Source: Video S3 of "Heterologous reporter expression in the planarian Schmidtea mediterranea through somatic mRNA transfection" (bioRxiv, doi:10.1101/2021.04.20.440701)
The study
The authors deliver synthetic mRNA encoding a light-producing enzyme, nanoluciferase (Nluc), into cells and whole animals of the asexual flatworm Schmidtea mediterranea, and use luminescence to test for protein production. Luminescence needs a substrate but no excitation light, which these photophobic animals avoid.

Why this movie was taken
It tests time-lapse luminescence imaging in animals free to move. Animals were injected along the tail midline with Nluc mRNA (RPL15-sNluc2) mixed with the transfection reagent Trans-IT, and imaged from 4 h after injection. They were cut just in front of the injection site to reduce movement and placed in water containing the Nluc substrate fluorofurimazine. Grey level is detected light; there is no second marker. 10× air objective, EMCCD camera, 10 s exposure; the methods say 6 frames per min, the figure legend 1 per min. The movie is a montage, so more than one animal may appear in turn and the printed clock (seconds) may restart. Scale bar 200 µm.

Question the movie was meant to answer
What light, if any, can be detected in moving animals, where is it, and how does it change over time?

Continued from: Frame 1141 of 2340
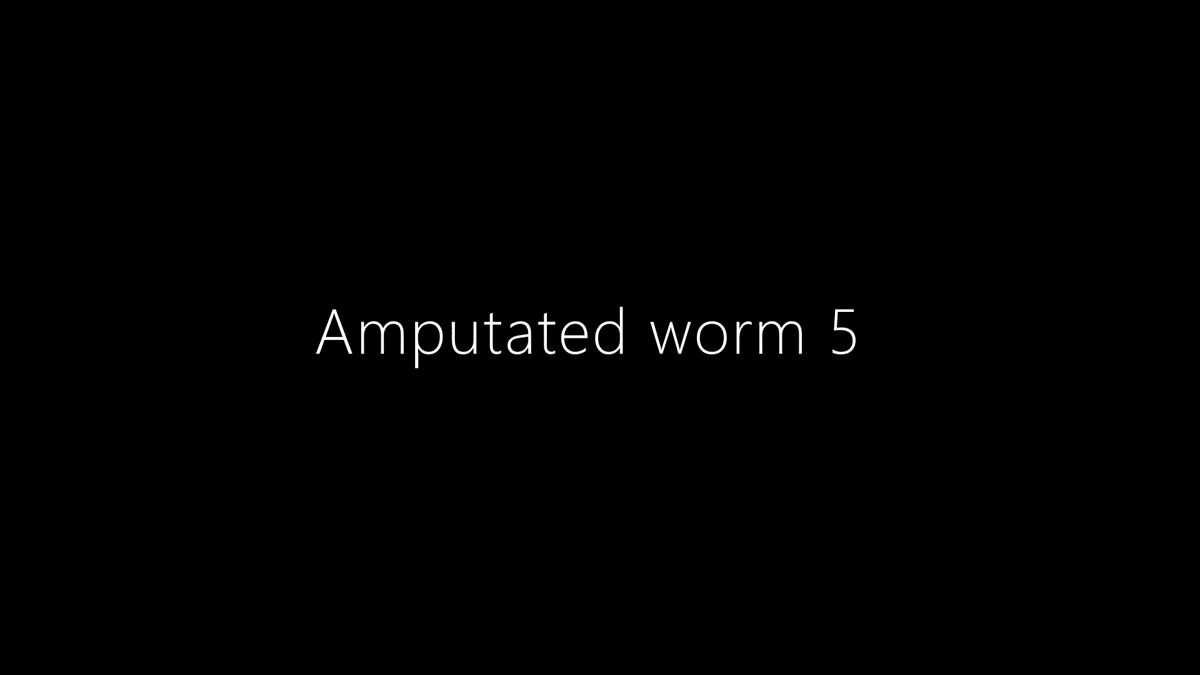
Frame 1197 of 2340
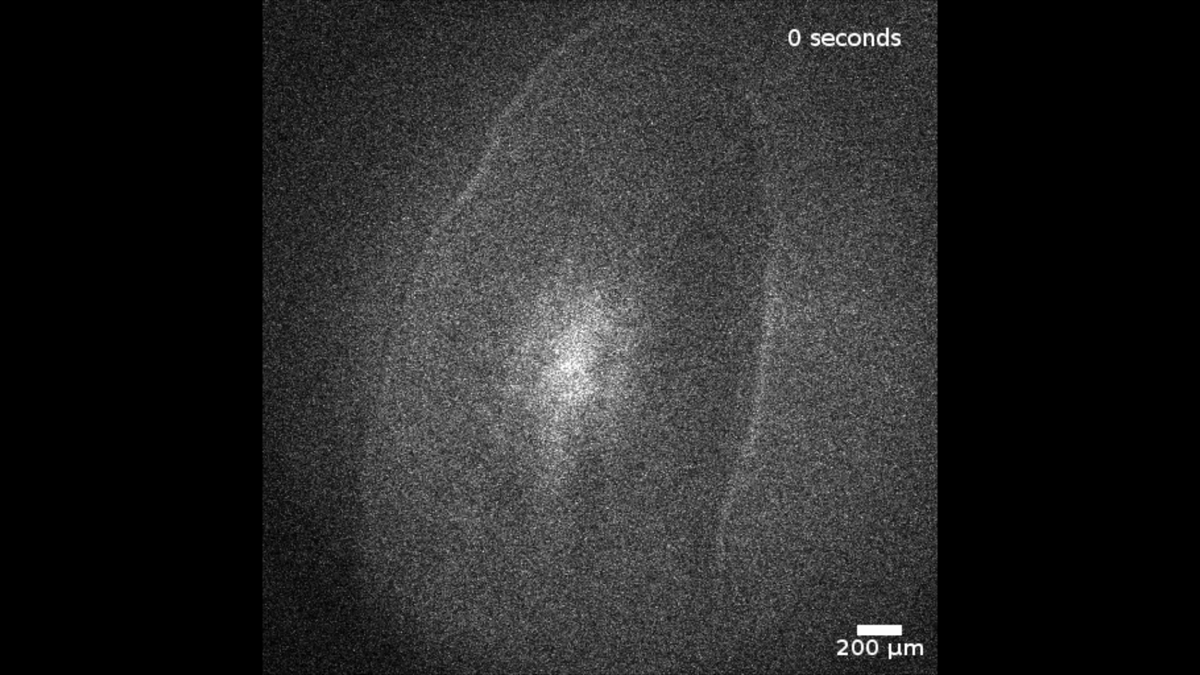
Worm 5, a further independent case, also emits light above background at its clock zero, so some of its cells have probably translated the Nluc mRNA too. The signal is one diffuse region about 1 mm long and 0.4 to 0.6 mm wide, with a brighter core and a fainter tail along the body's length, rather than separate compact sites. Its core lies almost midway between two margins about 1.9 mm apart, which supports local uptake around the midline injection. The margins converge toward one end, probably the body's taper, though the light does not show which end was cut.

The soft edges could mean that the mRNA mix spread more evenly, or that the emitting cells lie deeper and overlying tissue scatters their light. The core stands only modestly above the surrounding glow, but dose, depth, substrate entry and display scaling prevent a comparison of expression between animals. Tissue inside one margin is again darker than the water beyond, consistent with pigment shading substrate glow; the other side does not show this clearly.

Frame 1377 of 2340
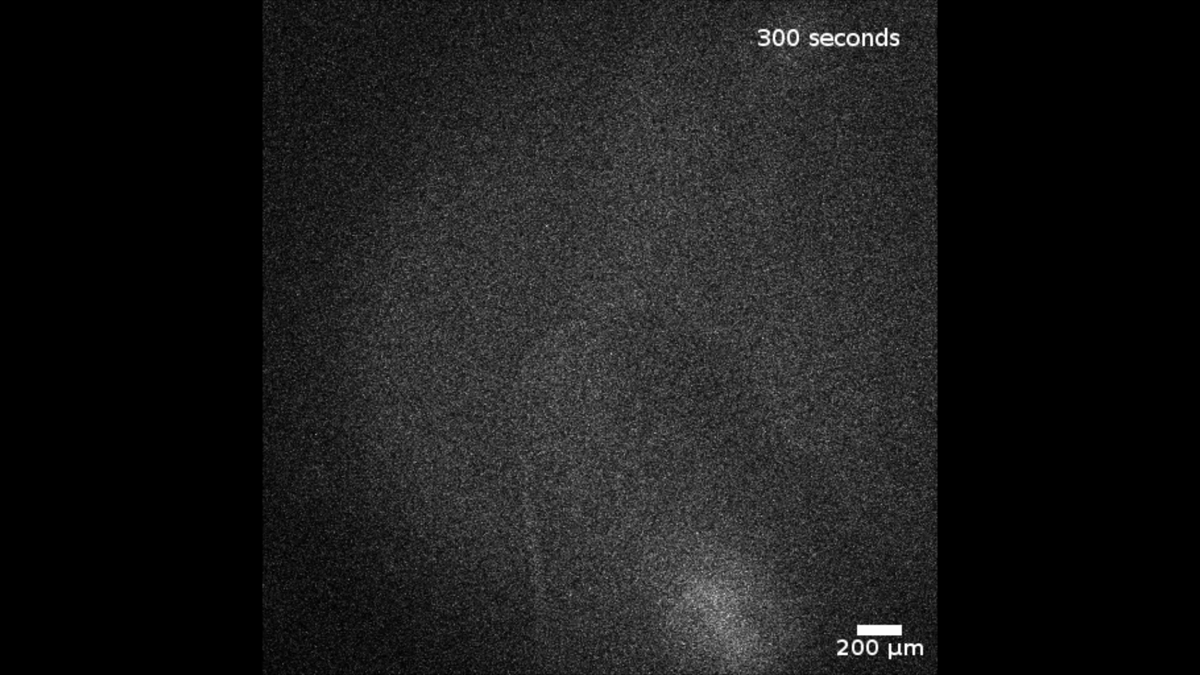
Worm 5 creeps away in two bursts, rounded end trailing, while its active Nluc stays near the midline. For the first 100 s the emitting core barely travels (about 1 to 2 µm/s), but one margin kinks, probably through local body-wall muscle contraction. The core then moves about 0.3 mm by 150 s and another 0.5 mm by 200 s (roughly 10 µm/s), nearly stops until 250 s, and advances about 0.45 mm by 300 s. Directional travel makes the rounded end more likely the tail tip.

That end stays 1.6 to 1.75 mm behind the core until about 250 s, then closes to roughly 1.3 to 1.4 mm as it is drawn forward. Longitudinal muscle is probably shortening the trailing body, although its edge is faint by then.

The core's forked glow at 50 to 100 s becomes a single column by 200 s, probably through changes in tissue depth or folding. It is still bright at 250 s, so the dimming at 300 s more likely reflects movement, depth or its place at the field edge than Nluc loss.

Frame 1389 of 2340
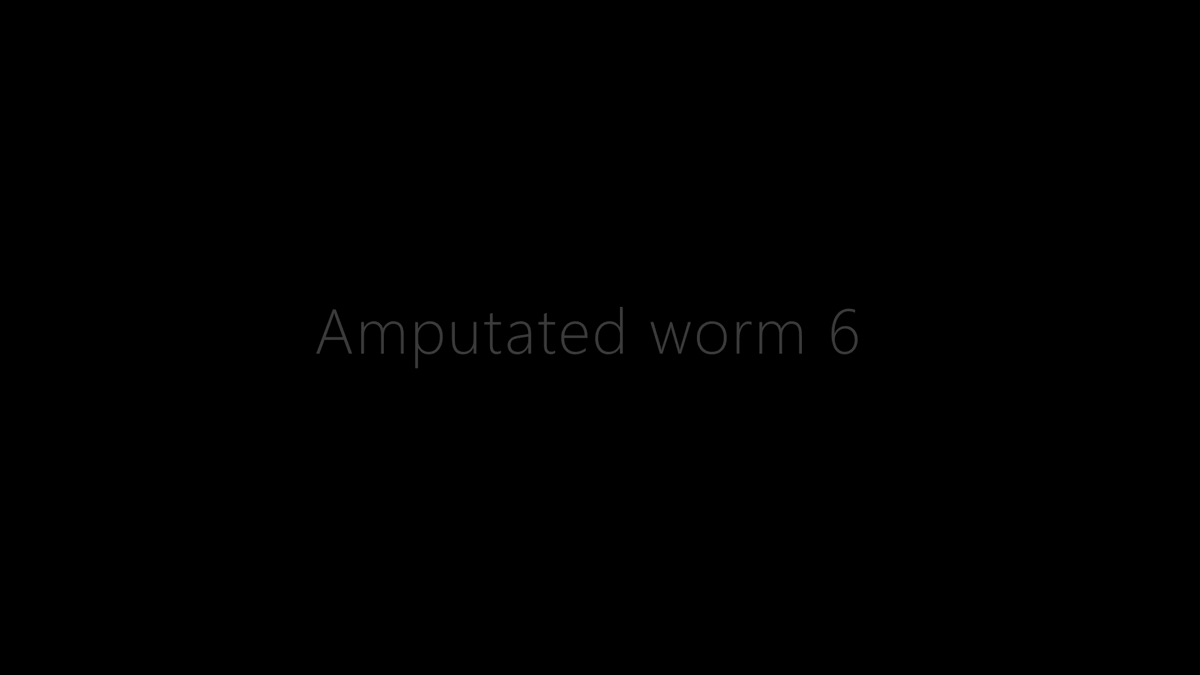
Worm 5's record ends while its tissue is still emitting. Its Nluc-containing core remains above background at 300 s as it nears the edge of the field, so the darkness that follows is a cut to the "Amputated worm 6" title card. No further movement or change in light occurs before the cut.

Across the five animals so far, the light stays with a limited region of tissue as the body creeps and bends. In the four with both margins visible that region lies near the midline; worm 3 shows only one margin. Spontaneous substrate oxidation would more likely give a diffuse glow in the water or over all exposed tissue, so this pattern favours Nluc made by cells around the injection. No animal without mRNA has been shown for comparison, however. The next worm is a further independent test of whether emission is again local and whether it lasts through movement.

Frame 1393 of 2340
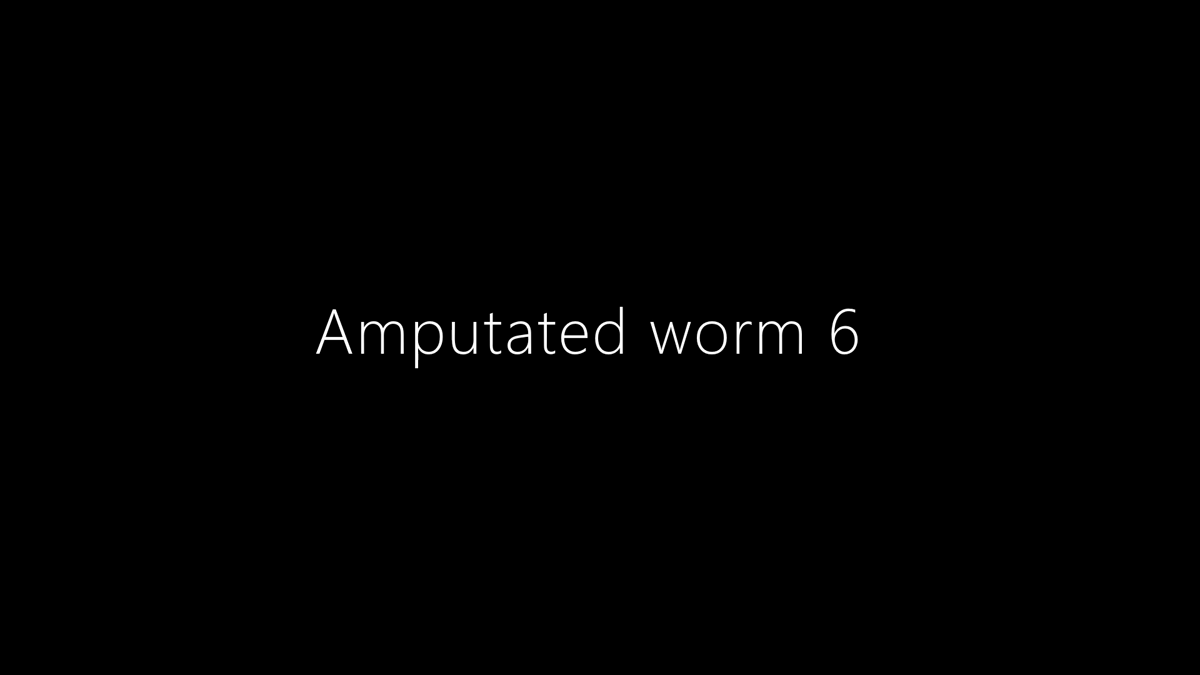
No planarian tissue is in view: only the "Amputated worm 6" title card brightens, so this interval says nothing new about Nluc activity or movement. Worm 5 was still emitting when its record was cut, and the darkness here is not a loss of enzyme, substrate or oxygen.

Worm 6 has not yet appeared. If its cells also took up and translated the mRNA, the light should stay with a limited region of tissue as the body creeps or bends. Glow spread over the whole body or the water would instead point to wider spread of the injected mix, leakage of enzyme through the cut, or substrate oxidising without Nluc.

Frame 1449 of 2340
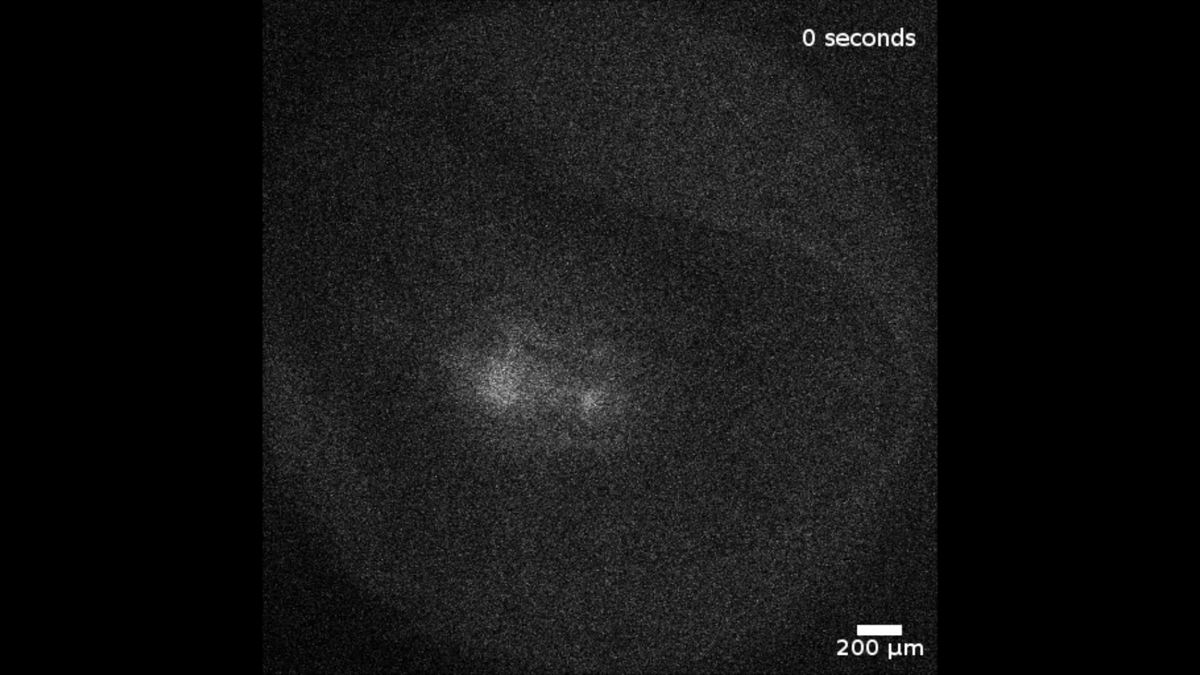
Worm 6, another independent case, also emits light above background at its clock zero, so some of its cells have probably translated the Nluc mRNA. The active enzyme is again confined to part of the tissue, not the whole body: a glow about 0.9 mm long and 0.6 mm wide holds a broad main patch and a compact focus about 0.4 mm away. The two sites probably reflect uneven spread or uptake of the injected mix, and the compact focus may lie nearer the surface, where tissue scatters its light less.

One faint margin runs about 0.8 mm to one side and seems to curve round beyond the compact focus. Tissue inside it looks darker than outside, again consistent with pigment shading substrate glow in the water. The opposite margin is unclear, so a midline position is plausible but not shown. One exposure cannot yet show movement or a change in Nluc output.

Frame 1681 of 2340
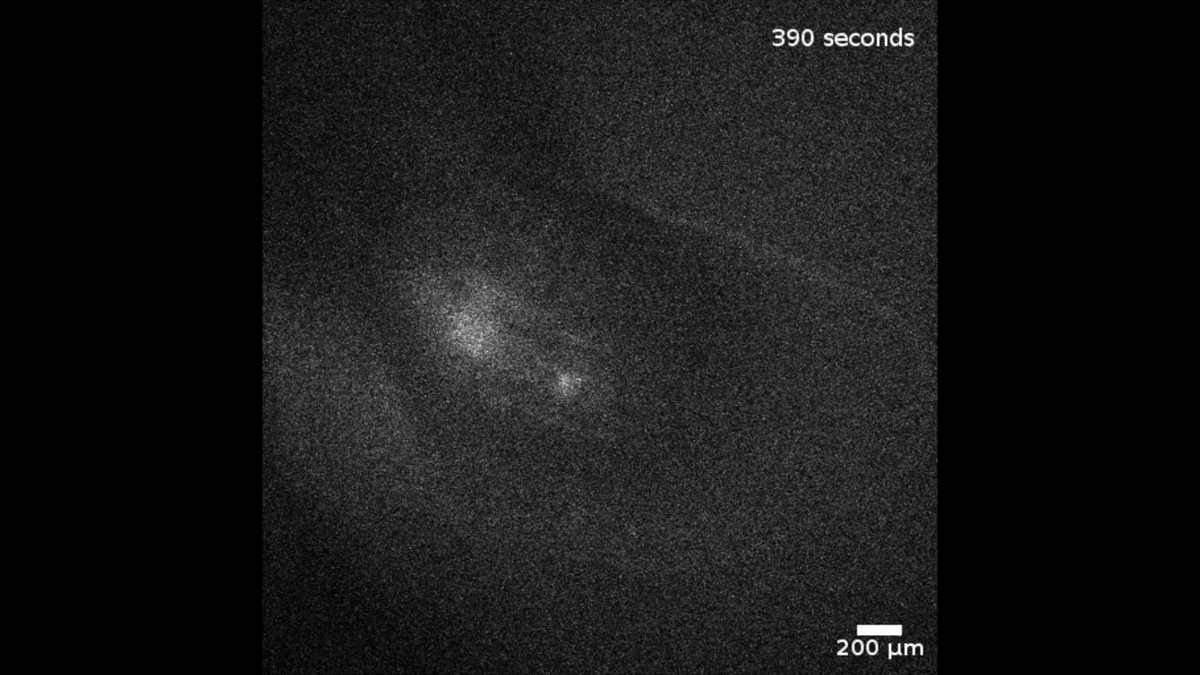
Worm 6 rests, then bends and stretches at its Nluc-rich end. For 190 s the main patch drifts only about 60 µm. From 260 to 390 s it swings about 0.27 mm (roughly 2 µm/s) while the compact focus shifts only 0.1 mm, so their row turns by about 20°. Their spacing grows from 0.4 to nearly 0.5 mm. One margin straightens, while the opposite tissue edge draws in behind the swinging main patch. Unequal body-wall muscle contraction with some lengthening probably drives this, as cilia alone would not bend the body.

At 70 to 130 s both margins are visible, about 1.6 mm apart, joined by a rounded end 1.4 to 1.5 mm beyond the focus. The row lies midway between them, so the midline position left open earlier is now supported.

Neither site dims steadily, so active enzyme and substrate persist. The water glow beside the main patch becomes more conspicuous, probably because shading tissue moved away, though leakage from the wound remains possible.

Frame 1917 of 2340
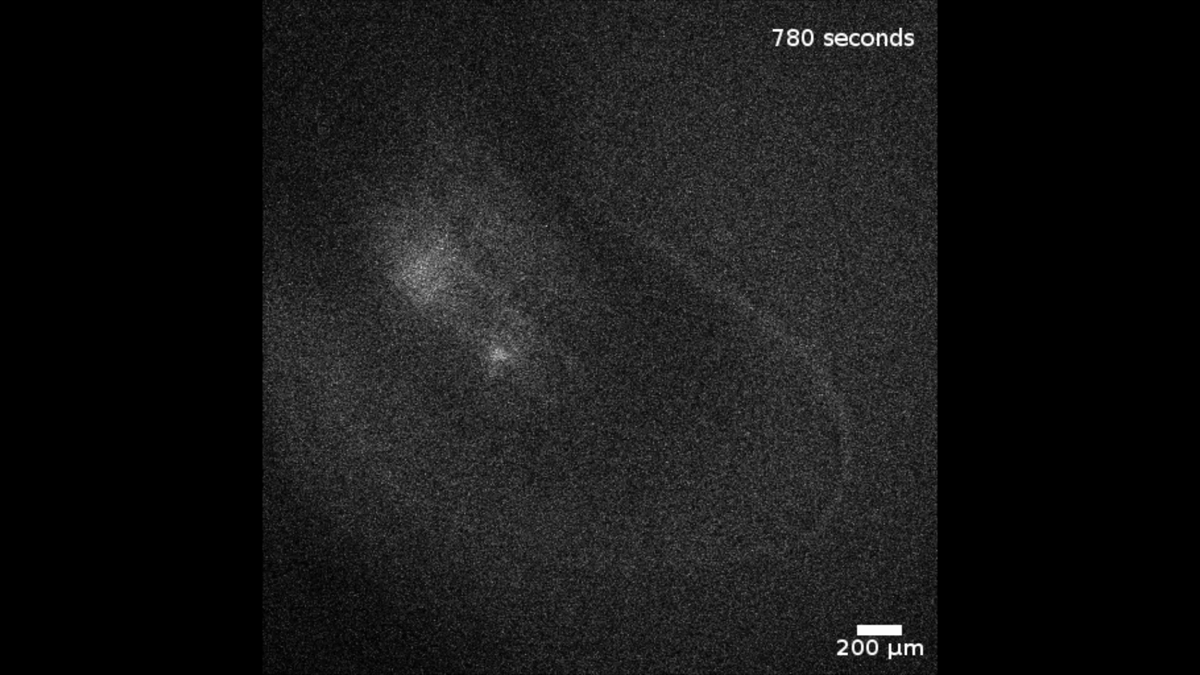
Worm 6 pauses, stretches, then draws its trailing body forward in one quick step. From 390 to 590 s the main patch shifts only about 0.15 mm, while its spacing from the compact focus rises from about 0.48 to nearly 0.6 mm. Between 590 and 600 s the rounded end moves in by about 0.3 mm, the focus jumps about 0.2 mm and the main patch about 0.15 mm, so the rear travels farthest and the body shortens. By 610 s the spacing is back to 0.48 mm. Travel then almost stops, although the row keeps turning, about 17° overall. Longitudinal body-wall muscle probably shortens the lengthened body. Because the rounded end again follows, it is more likely the tail tip than the cut.

The main patch becomes dimmer and broader during that step, at 600 to 610 s, and stays so, whereas the focus stays compact. The timing makes altered tissue depth or position in the field likelier than Nluc loss, though slow local substrate depletion is not excluded. Emission still persists at 780 s, the longest record so far. The outside glow beside the patch is no brighter than at 390 s, which gives no support to progressive enzyme leakage.

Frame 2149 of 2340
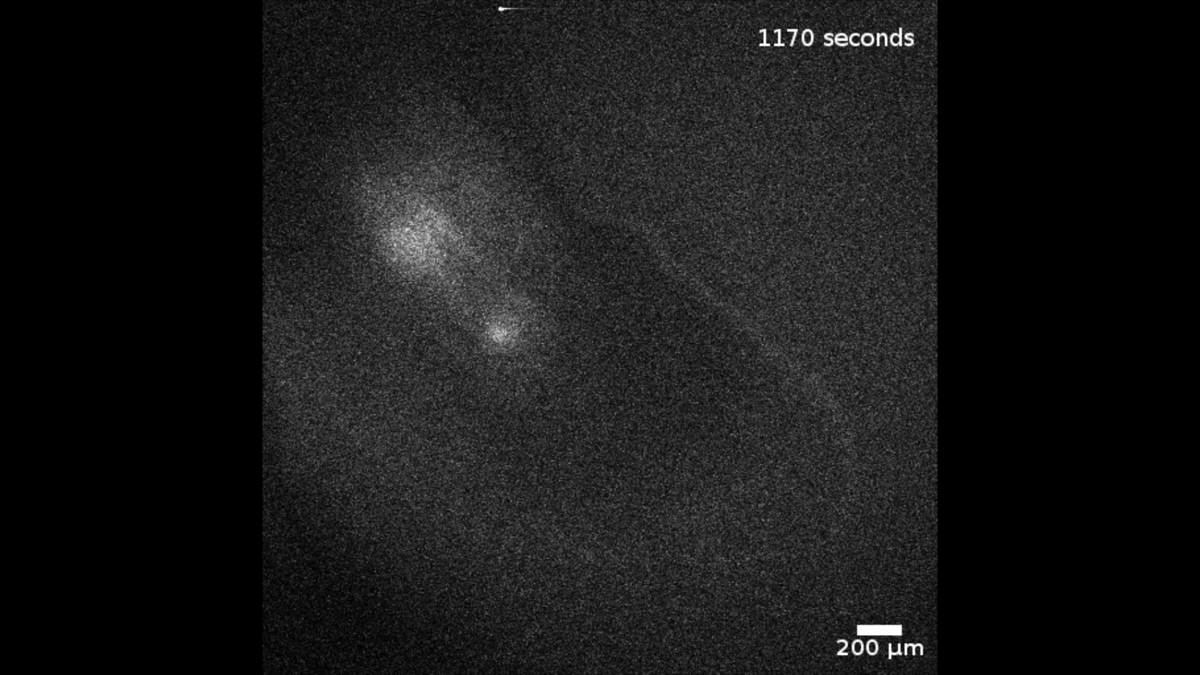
Worm 6 slips back, extends its Nluc-rich end twice and settles, with its trailing body following little. Both sites creep until about 920 s, then recoil together by about 0.15 mm within 10 s. From 950 to 970 s the main patch shoots forward about 0.33 mm (roughly 16 µm/s) but the compact focus only 0.22 mm, so their spacing grows from about 0.5 to 0.65 mm. By 1040 s the patch has drawn back nearly 0.2 mm, the spacing is about 0.55 mm, and the margin beside it has buckled outward. A smaller extension to 0.62 mm follows at 1090 s, when that margin straightens, and is reversed by 1130 s. The rounded end moves far less, so body-wall muscle is probably lengthening and shortening the front against an anchored rear, rather than cilia carrying the fragment along.

Both sites brighten with the first extension. The main patch then holds while the focus dims by 1030 to 1060 s; both peak again at 1090 to 1100 s, during the second extension, then dim partly. The recovery weakens the earlier idea of steady substrate depletion. Stretching may thin the overlying tissue and let more light out, though better substrate or oxygen entry is possible. New translation alone would not explain the up-and-down pattern of the focus. Emission persists at 1170 s.

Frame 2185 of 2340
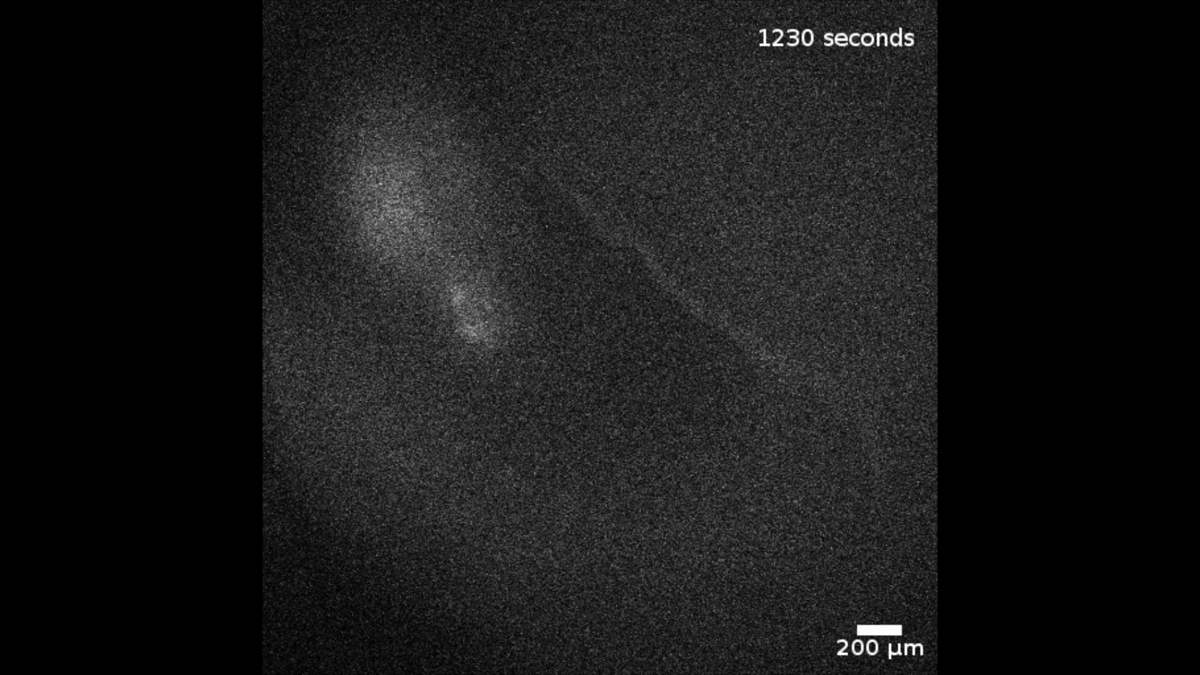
Worm 6 holds still for about 40 s, then stretches again, this time perhaps at both ends. Until 1210 s neither Nluc site moves clearly. By 1230 s the main patch has advanced nearly 0.2 mm (about 9 µm/s) and the compact focus by roughly 0.1 mm. The buckled margin straightens and draws slightly inward, while its faint curve toward the rounded end moves outward by about 0.1 mm. Circular body-wall muscle probably squeezes the body longer as longitudinal fibres relax, although a swing or roll of the rear edge could produce a similar outline.

The main patch dims and lengthens, and the focus becomes a streak with two peaks about 0.15 mm apart along the body. A quick shift during the 10 s exposure could double one site, or the stretch may separate two groups of emitting cells. The two earlier stretches, at 970 and 1090 s, coincided with brightening, so lengthening alone does not set the output; a change this abrupt fits movement and tissue depth better than Nluc loss.

